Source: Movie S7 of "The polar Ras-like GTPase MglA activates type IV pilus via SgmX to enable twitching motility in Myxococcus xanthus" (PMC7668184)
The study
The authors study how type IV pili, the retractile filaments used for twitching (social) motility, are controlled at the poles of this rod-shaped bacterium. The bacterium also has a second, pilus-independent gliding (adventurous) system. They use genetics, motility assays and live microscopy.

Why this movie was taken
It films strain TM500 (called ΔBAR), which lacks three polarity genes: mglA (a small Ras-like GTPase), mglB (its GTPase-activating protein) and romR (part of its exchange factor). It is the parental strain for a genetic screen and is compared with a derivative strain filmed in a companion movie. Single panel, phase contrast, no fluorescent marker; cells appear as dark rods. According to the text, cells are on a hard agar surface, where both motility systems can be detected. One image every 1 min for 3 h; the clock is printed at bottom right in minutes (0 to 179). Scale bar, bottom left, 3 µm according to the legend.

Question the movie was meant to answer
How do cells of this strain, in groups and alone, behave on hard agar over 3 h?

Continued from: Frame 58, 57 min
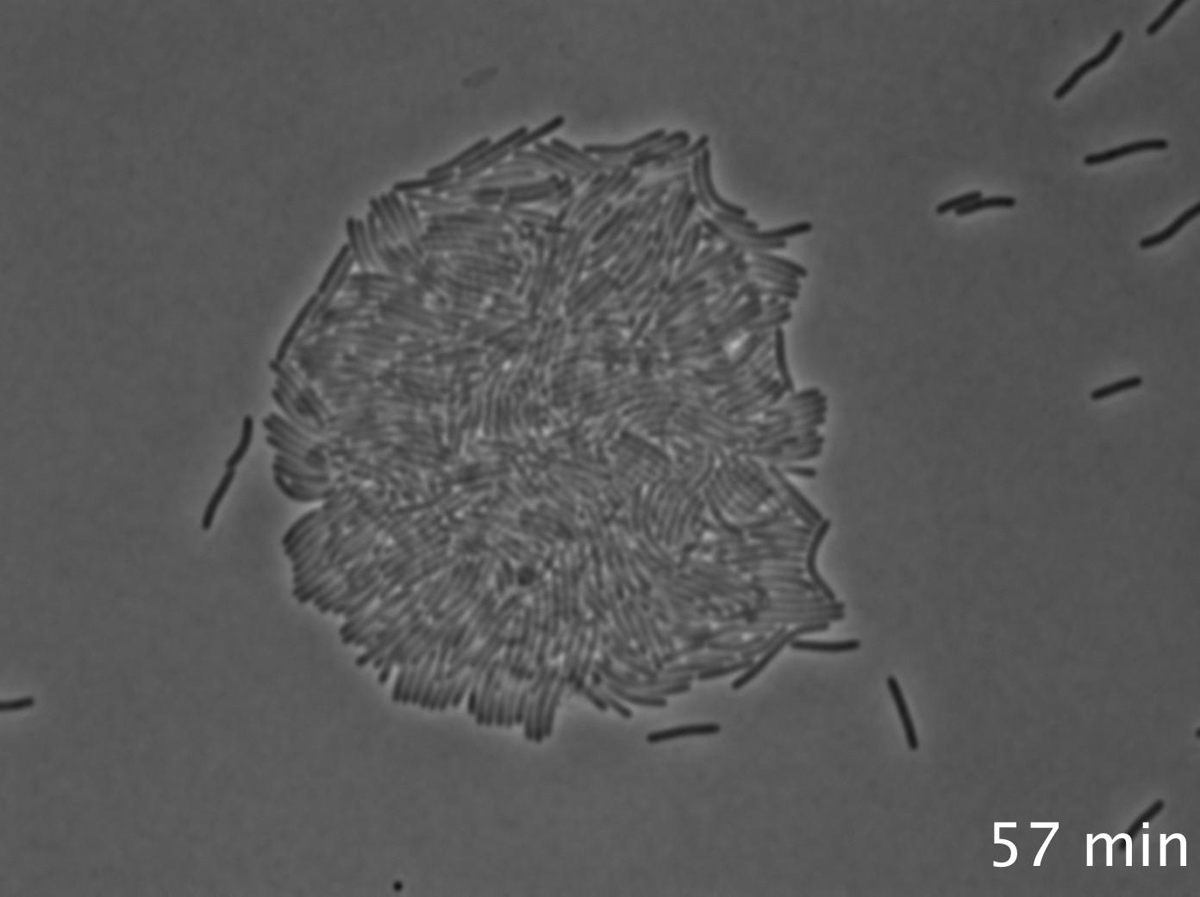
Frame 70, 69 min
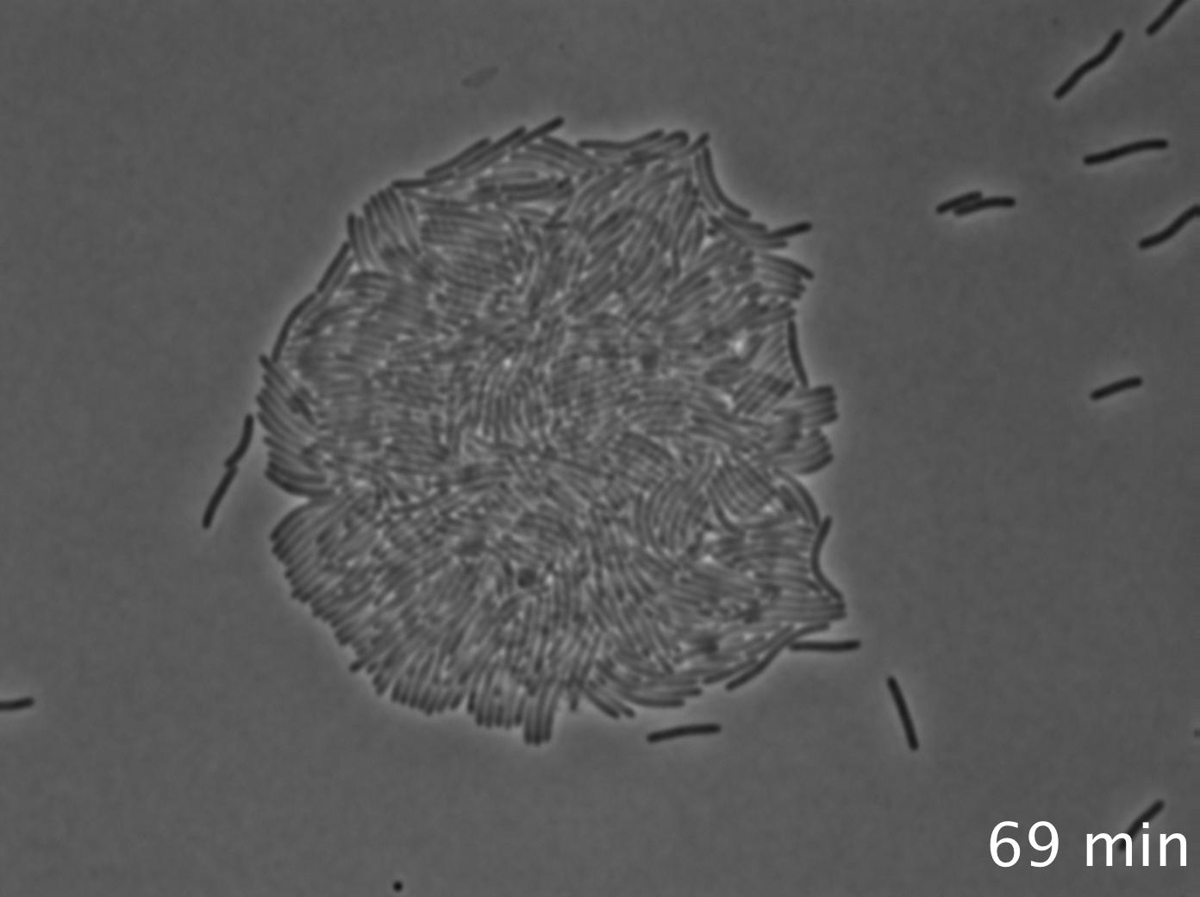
The group keeps expanding unevenly, and its flexible edge cells now register the pressure behind them. On the margin next to the notched loner, a straight row of edge rods bows outward by 63 min, while the bundle below reorients from pointing outward toward lying along the edge; the neighbouring bundle advances about a cell width.

On the opposite margin, change is partly abrupt. Between 61 and 63 min a straight edge rod slips loose from the tip of the inward-bowed cell and curves, and a rod protruding nearby is drawn into alignment with its bundle. This fits stress built by elongation and released by slipping, although pili retracting on a neighbour could also draw that rod in. Just behind the outward-pointing bundles there, rods lose their separate outlines by about 63–66 min and a smooth, darker block remains, probably cells tilting or overlapping as crowding increases; other dark spots appear deeper inside.

The solitary cells still do not travel. The notched loner's halves now look slightly offset at their junction, consistent with near-complete division, yet they have not moved apart.

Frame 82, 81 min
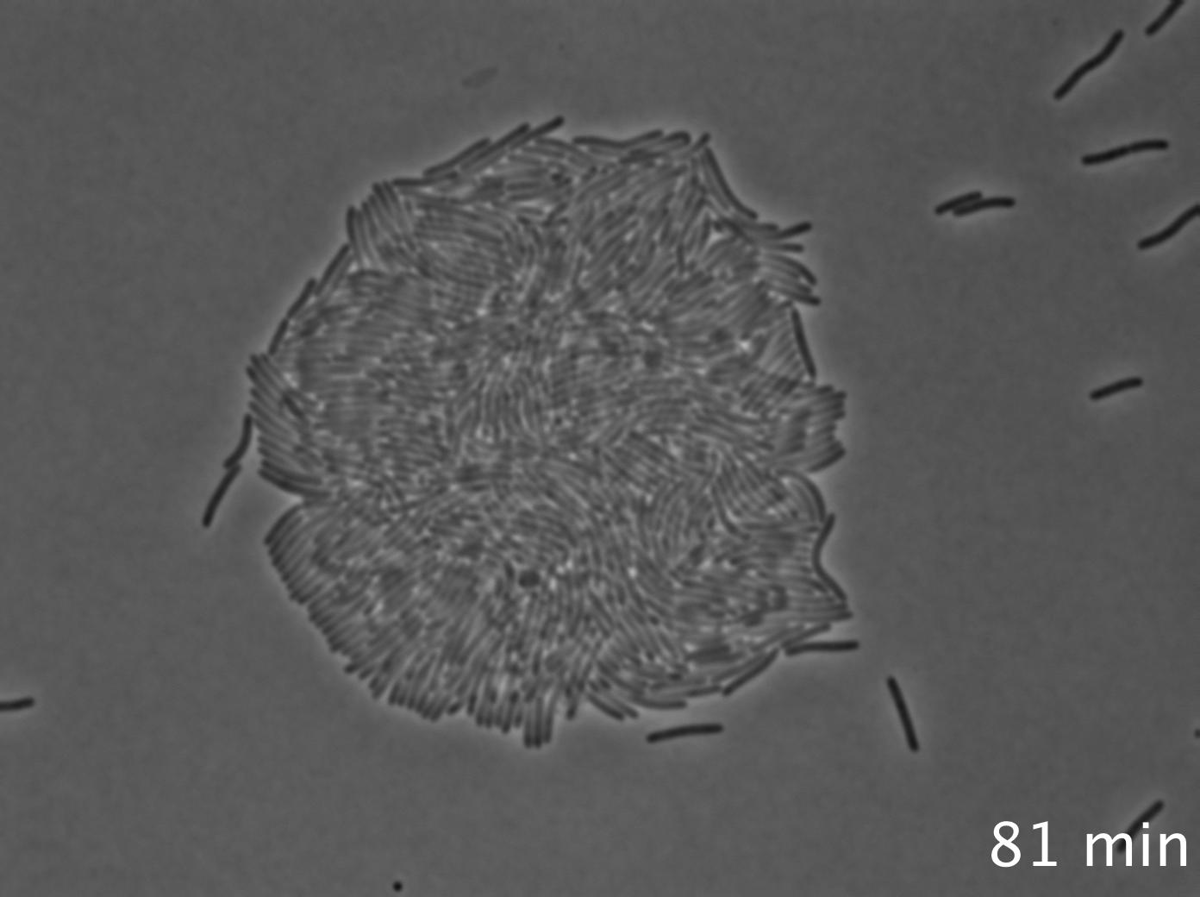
The group keeps widening through growth pressure, and its edge has now reached a cell that never moved toward it. The bundles facing the notched loner advance gradually by about one cell width until they lie against the near half of that loner, which keeps its place. Being touched neither sets it crawling nor visibly drags it, at least so far. On the opposite margin, the outward bundles also gain about a cell width and one fans its tips apart, while the lower edge barely moves.

The edge row that bowed outward earlier now separates into staggered rods as a bundle just above pushes its tips through the margin. One concave edge cell straightens, but the sharply bowed one stays pinned. Dark patches inside become more numerous, probably more cells forced to tilt or overlap.

Several loners lengthen slightly at their ends without changing place, near the limit of what can be resolved. This favours growth as the main driver, though pilus pulls between neighbours remain possible.

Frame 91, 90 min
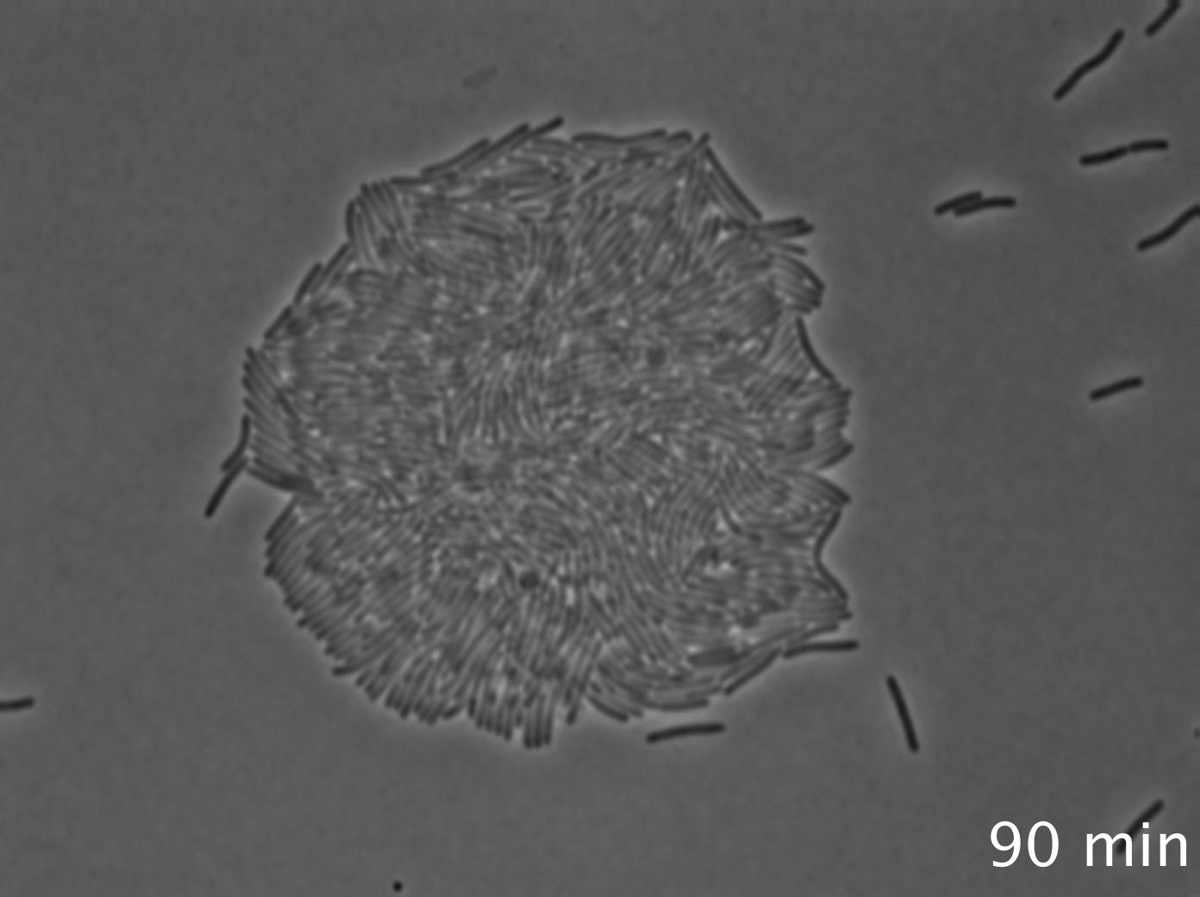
Cell division is now clear among the loners, which supports growth as a force loading the group. In the cluster's neighbourhood far from the group, a solitary rod divides near its middle: its neck thins steadily from about 78 min and has become a clear gap by 86–88 min, and its daughters stay end to end instead of crawling apart.

The notched loner also resolves into two cells that can move independently, and one moves back and forth. From about 82 min its far half slides lengthwise toward the group, partly alongside the near half, which barely moves. It returns to its starting place in one minute at 85 min, slides in again by up to 0.75 µm, about one and a half cell widths, at 87–88 min, and has begun to back out by 90 min. Steady outward pressure would neither draw it inward nor let it go repeatedly. Tugs and releases by residual pili would fit, as would elastic slipping against adhesive neighbours, and phase contrast cannot choose between them. Fully isolated rods show no such steps.

On the opposite margin, a straight edge rod bends by 84 min as the bundle beneath it presses outward. Below, curved rods swing to point outward between 86 and 88 min while the sharply bowed cell stays pinned, again suggesting stored stress released in slips.

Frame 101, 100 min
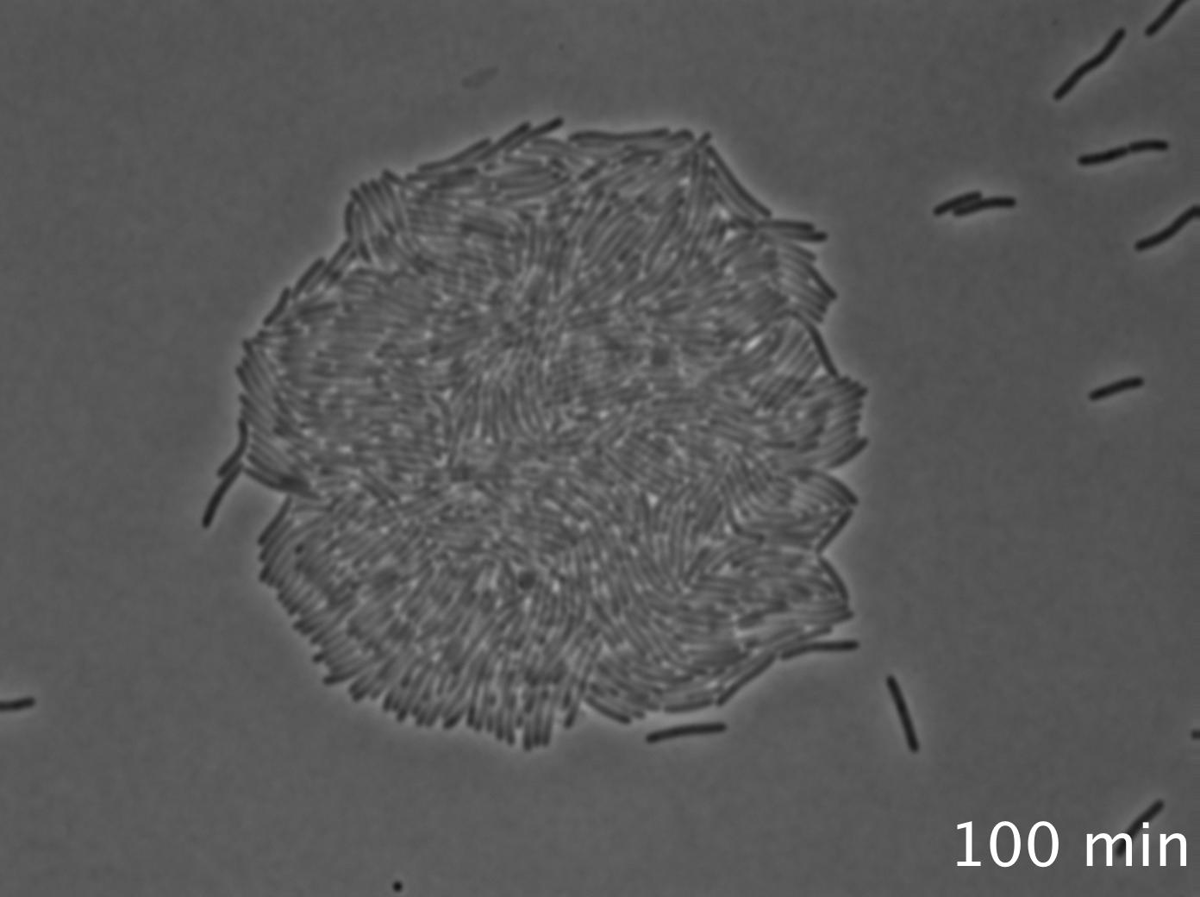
The group is still being pushed outward by growth, and the sharply bowed edge cell now appears to be giving way at its middle. Its smooth curve sharpens from about 95 min into a V, and by 100 min its lower half bulges outward while the vertex stays back. The hinge resembles the earlier notched loner, so this is probably a division site yielding under load, although a simple buckle is possible.

The bundles above it gain about one cell width or slightly more, and the concave edge rod higher up is pushed out and straightened as cells fan behind it. Deeper inside, a dark patch flanked by gaps fades by about 95 min as neighbours realign, so crowded or tilted cells can apparently settle back; two older dark spots persist.

The notched loner's outer sister slides back to where it began. It jumps outward by about half a micrometre at 91 min, creeps in partway again by 95 min and is back out at 96 min, then varies only slightly. The margin beside it advances far less than this, so passive pushing alone does not explain the motion; relaxing adhesion or intermittent pilus pulls could. There is no net travel. Distant loners, including the recently divided pair, stay put, so separation from a sister does not trigger crawling.

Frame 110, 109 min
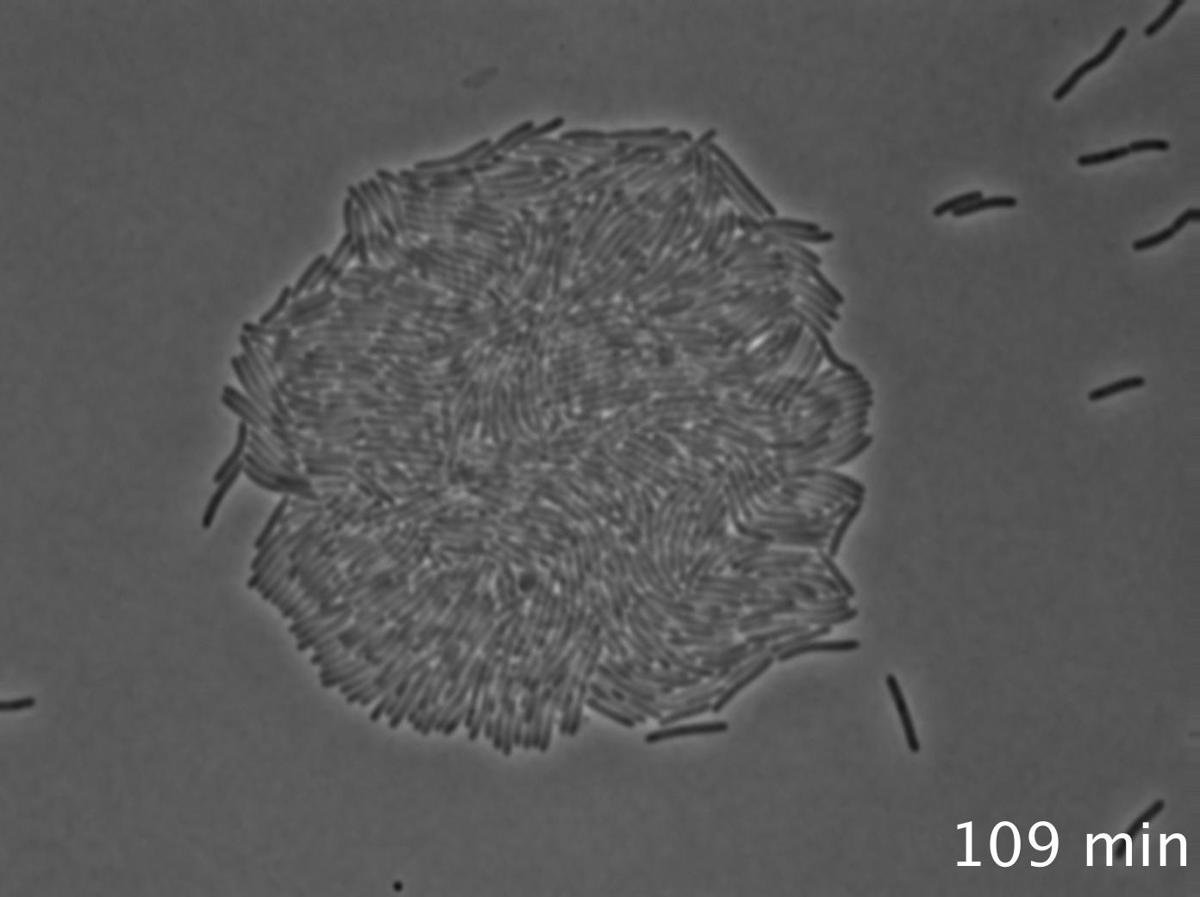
Growth pressure keeps pushing the group outward, and the flexible edge cells are shaped by whichever bundle presses on them. On the margin facing most of the loners, an outward-pointing bundle gradually turns into a rounded dome, its outer rods swinging to lie along the edge. The nearly straight rod just above bends into an S, its lower end following the dome, as expected for a cell carried passively by its neighbours.

The V-shaped edge cell moves outward by about a cell width at its vertex. Its arms now curve separately and seem to part there, making division more likely than a simple buckle.

Across the group, rods just above the notched loner's daughters push out by one to two cell widths, with staggered tips. Such staggering suggests neighbours slipping lengthwise, by pressure or possibly pilus pulls, while the daughters shift only slightly. The distant loners still do not travel, though one at the field edge develops a kink, possibly another division site.

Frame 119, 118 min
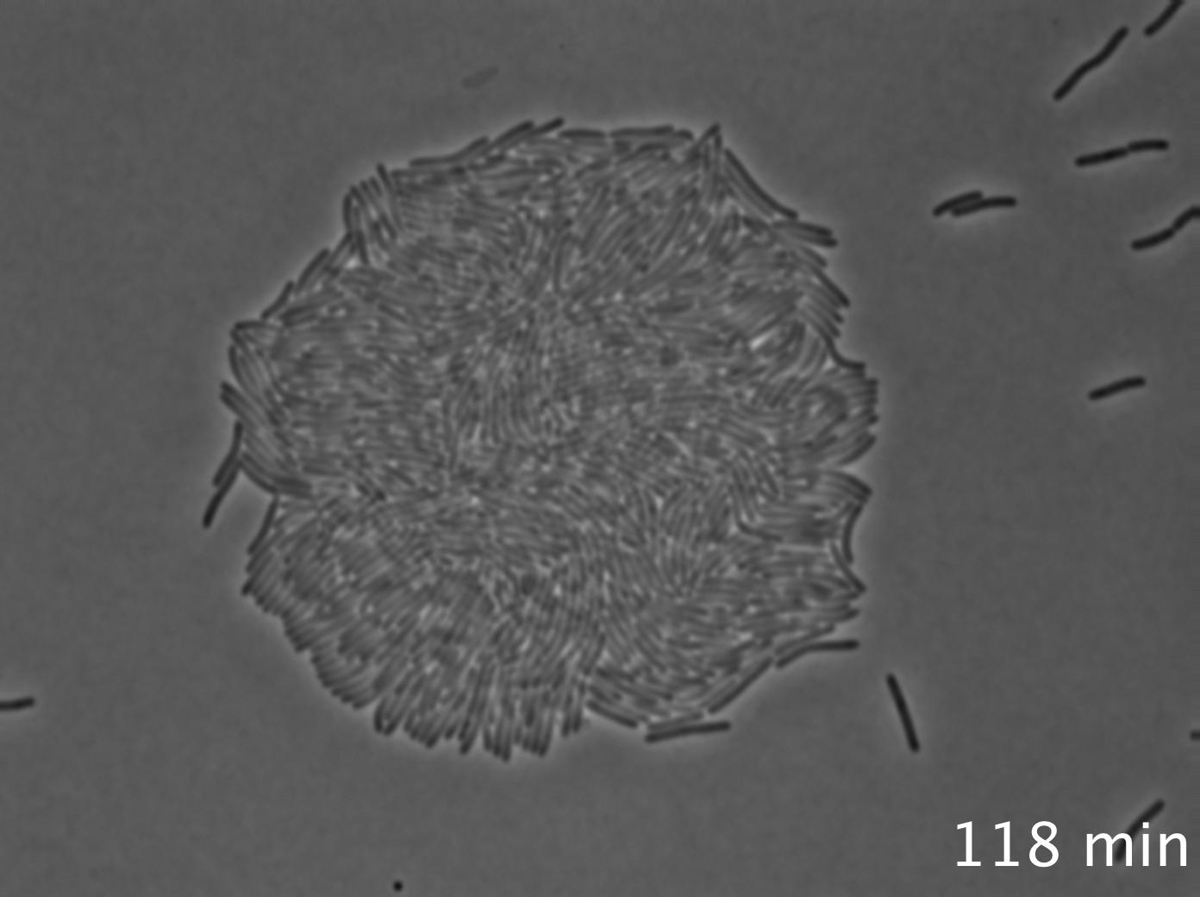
Growth pressure keeps widening the group, and the V-shaped edge cell now behaves as two daughters. Its arms stop meeting end to end by about 114 min. The upper one bows inward while its lower end slips outside the top of the other, so the buckle explanation now looks unlikely.

The dome above does not stay smooth: its outer rods again show staggered outward tips, and the S-shaped neighbour's lower end is carried out with them. At the corner farther up, a bundle pushes its tip through the margin and a straight edge rod bows inward as it moves outward. These shifts remain about a cell width or less, consistent with growth-driven slipping, though pilus pulls between neighbours are not excluded.

The older dark spot in the lower interior fades by 118 min, probably as a tilted or overlapping cell settles back into the layer. The loners still do not travel, and the kinked one at the field edge shows a sharper hinge, strengthening the case for division.

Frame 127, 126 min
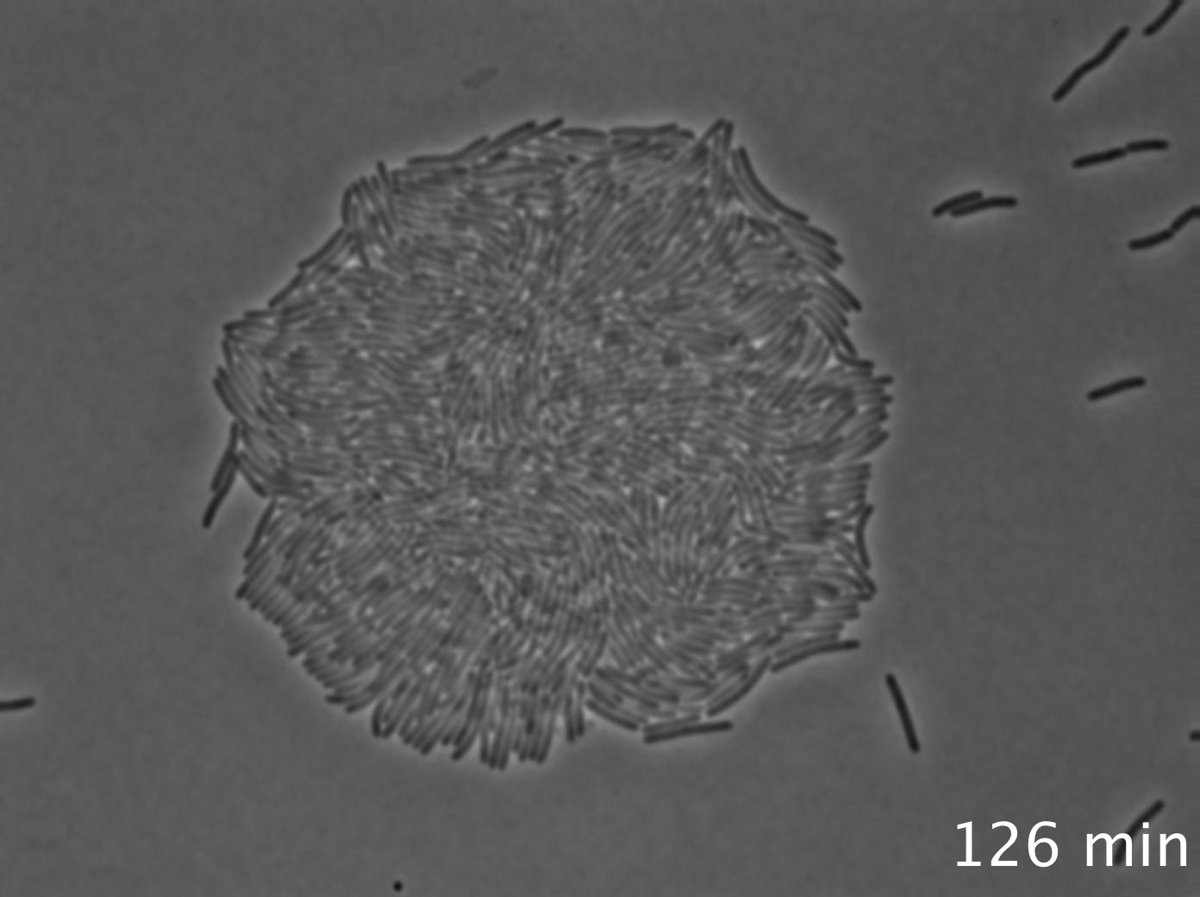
The group keeps expanding under growth pressure, and at one place on its edge stored stress appears to release quickly. On the margin facing most of the loners, the bundle just above the divided edge cell had outer rods curving down over its upper daughter. Within a single minute, between 119 and 120 min, these rods straighten and swing side by side into an even, outward-pointing row, narrowing the notch beneath the dome. The front then changes little, so this looks like flexible cells springing free of a constraint. Pilus pulls between neighbours remain possible, but need not be invoked.

The two daughters are carried outward by about a cell width, yet the upper one stays bowed, again behaving passively. Behind the S-shaped edge cell, a gap in the layer shrinks abruptly by 122 min as neighbours close in, while small new gaps open nearer that cell.

Rods above the notched loner's daughters also advance by about a cell width. The outermost daughter stays put, and the distant loners show at most slight lengthening.

